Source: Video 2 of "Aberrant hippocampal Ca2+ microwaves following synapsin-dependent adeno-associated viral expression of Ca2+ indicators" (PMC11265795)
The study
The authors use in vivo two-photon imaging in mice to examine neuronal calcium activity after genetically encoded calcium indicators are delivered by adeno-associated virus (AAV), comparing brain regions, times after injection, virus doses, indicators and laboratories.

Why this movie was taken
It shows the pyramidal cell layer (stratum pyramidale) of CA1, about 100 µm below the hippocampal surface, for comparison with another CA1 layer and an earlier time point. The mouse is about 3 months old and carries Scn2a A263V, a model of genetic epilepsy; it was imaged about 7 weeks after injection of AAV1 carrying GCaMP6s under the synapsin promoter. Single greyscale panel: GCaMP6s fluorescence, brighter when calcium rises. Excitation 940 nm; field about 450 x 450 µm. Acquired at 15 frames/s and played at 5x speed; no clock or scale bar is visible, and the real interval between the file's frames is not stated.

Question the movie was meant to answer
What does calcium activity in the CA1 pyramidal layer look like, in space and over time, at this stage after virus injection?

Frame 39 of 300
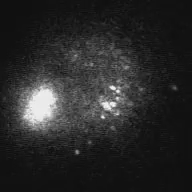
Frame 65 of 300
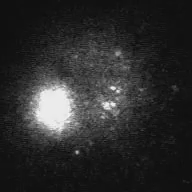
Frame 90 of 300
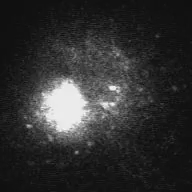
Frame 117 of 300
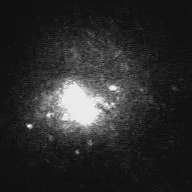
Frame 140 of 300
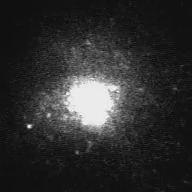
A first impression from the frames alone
Two cells flare in the same order, at a similar lag, before and after the wave. Seen: A is dim at frame 1, bright at frame 9, then fades. B stands out near frame 26. After the wave, A brightens again near frame 213 and B near frames 226-231, apparently at the same positions. The A-to-B lag is roughly 15-20 frames both times, and each pair follows a decline of the cluster core. The notes treat the later flares as isolated single-cell events. Inference: afterglow may contain an ordered local reactivation, such as rebound firing or release from inhibition at cell-specific delays. With two cells and two repeats, chance is a serious alternative, and B's late flare near frame 300 has no matching A flare.

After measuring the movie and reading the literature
Two cells' matching flare delays may be coincidence
Two mouse hippocampal neurons flare in the same order twice, 20 and 24 frames apart, before and after one calcium wave, but one of them also flares alone a third time, and with two repeats in one movie this cannot be told from coincidence.

The test that would decide this, the same two cells followed through many waves with unsaturated traces, cannot be run. One wave crosses them in this movie, and the earlier movie of the same layer does not register to this field. The claim below covers two cells and five flares.

The flares are real. Cell A jumps at frames 3 and 206; cell B, 36 µm away, at 23, 230 and 292. Steps are 7 to 13 times the trace noise, neighbouring somata stay steady, and image shift is at most 0.2 pixel. A leads B by 20 and then 24 frames. The first reader's description holds, with slightly late frame numbers.

The step to an ordered local reactivation is not supported. A leads in two of B's three flares; B's largest has no A before it. Cell D precedes B by 16 and 18 frames on two occasions, yet A and D are 4 frames apart early and 68 late. So 2 of 12 ordered pairs among four repeat-firing cells match. When events are swapped among cells, some pair matches within 4 frames in 16-39% of shuffles. Two larger movies show no excess under that test (13 against 10.4; 72 against 68.5), though it would miss a handful of true pairs.

Some measurements go against coincidence. A-B alone, fixed in advance, has a chance probability of about 1-5%, and finding two matching pairs gives p from 0.013 to 0.15 by setting. Uniform-time shuffles gave an excess in video 1, removed by swapping. The wave itself reaches A 28 frames before B, and the later flares come 84 and 80 frames after its arrival. The second pair could therefore echo the wave's order, leaving less for a direct A-to-B link to explain.

A common delay after the wave fits poorly: measured from departure it is 25 and 44 frames, and two other cells flare 119 and 132 frames after arrival. Sharp flares followed at only 3 of 111 covered spots here, with 17 after 293 spots in video 1 and no cell there doing so after two waves. No wave is seen crossing these cells before the first pair. Mechanism is untested throughout.

The source paper's Figure 1d shows isolated events between waves in another mouse, without analysis of their order. Repeated hippocampal sequences tested against event swapping are known (PMC3689151), as is the dispute over chance repeats (PMC2599887). Coincidence among sparse flares remains the best reading, about 70% likely (inference).

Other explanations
1. Flares at a delay set by the wave, including rebound or release from inhibition (about 13%). For: A and B flare 84 and 80 frames after wave arrival. Against: measured from wave departure the delays are 25 and 44; D and (123,93) flare 119 and 132 frames after arrival and B again at 142; only 3 sharp flares in 90 frames after 111 wave-covered spots here, 17 after 293 in video 1, and 0 cells there flared after two waves (weak flares or those in bright surroundings are missed). It does not explain the first pair, before which no wave crosses these cells in view; an earlier unseen wave is inference.
2. Shared slow excitability or network state that bunches flares (about 9%). For: several cells flare at frames 3-7 and (88,43) steps up at 230 with B, although the wave itself then reaches (88,43). Against: no behaviour or field potential to test it.
3. Fixed A-to-B drive (about 5%). For: two lags 4 frames apart. Against: B alone at 292.
4. Motion, focus, saturation or glow artefact (about 3%). Against: checks.

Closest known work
Nearest opened: PMC3689151 (passages). Repeated multi-cell sequences in hippocampal CA3 slices exceed event-swap surrogates. Same: cells repeat in order, judged by swapping events. Differs: millisecond precision, thousands of sequences, slices, no wave. Left as new here would be order in the aftermath of a microwave, which is not established.
PMC2599887 (opened, passages): disputes whether precise repeats exceed chance; its mouse cortex in vivo data could not reject chance. Same statistical trap; intracellular currents.
PMC11265795 (source, opened): the same movie; isolated events visible in Fig 1d, no pair-lag analysis.
PMC3964823 and PMC5955878 (search abstracts only): learned CA1 sequences; variable single-unit participation in absence seizures.

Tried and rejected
A loose step detector was dominated by the wave edge; replaced by per-cell traces with a background cap.
Uniform-time shuffles gave an excess in video 1 (72 against 52.7, p=0.005) and the main movie (2 against 0.33, p=0.035) but not video 4 (13 against 14.2, p=0.69). Event swapping, which keeps population timing, removed it in video 1 (p=0.33) but not the main movie (2 against 0.17, p=0.013). Across tolerances and lag windows the main-movie value runs 0.013-0.15.
Positive control: 15 synthetic ordered pairs in 80-cell random rasters raised hits from 13-17 to 28-35; 5 pairs gave 14-26. A handful of true pairs would be missed.
Video 4 is noisy: 46 inverted steps against 112 onsets; main 2 against 23; video 1 64 against 418.
Tracing A and B in video 4 was rejected because the field does not register.

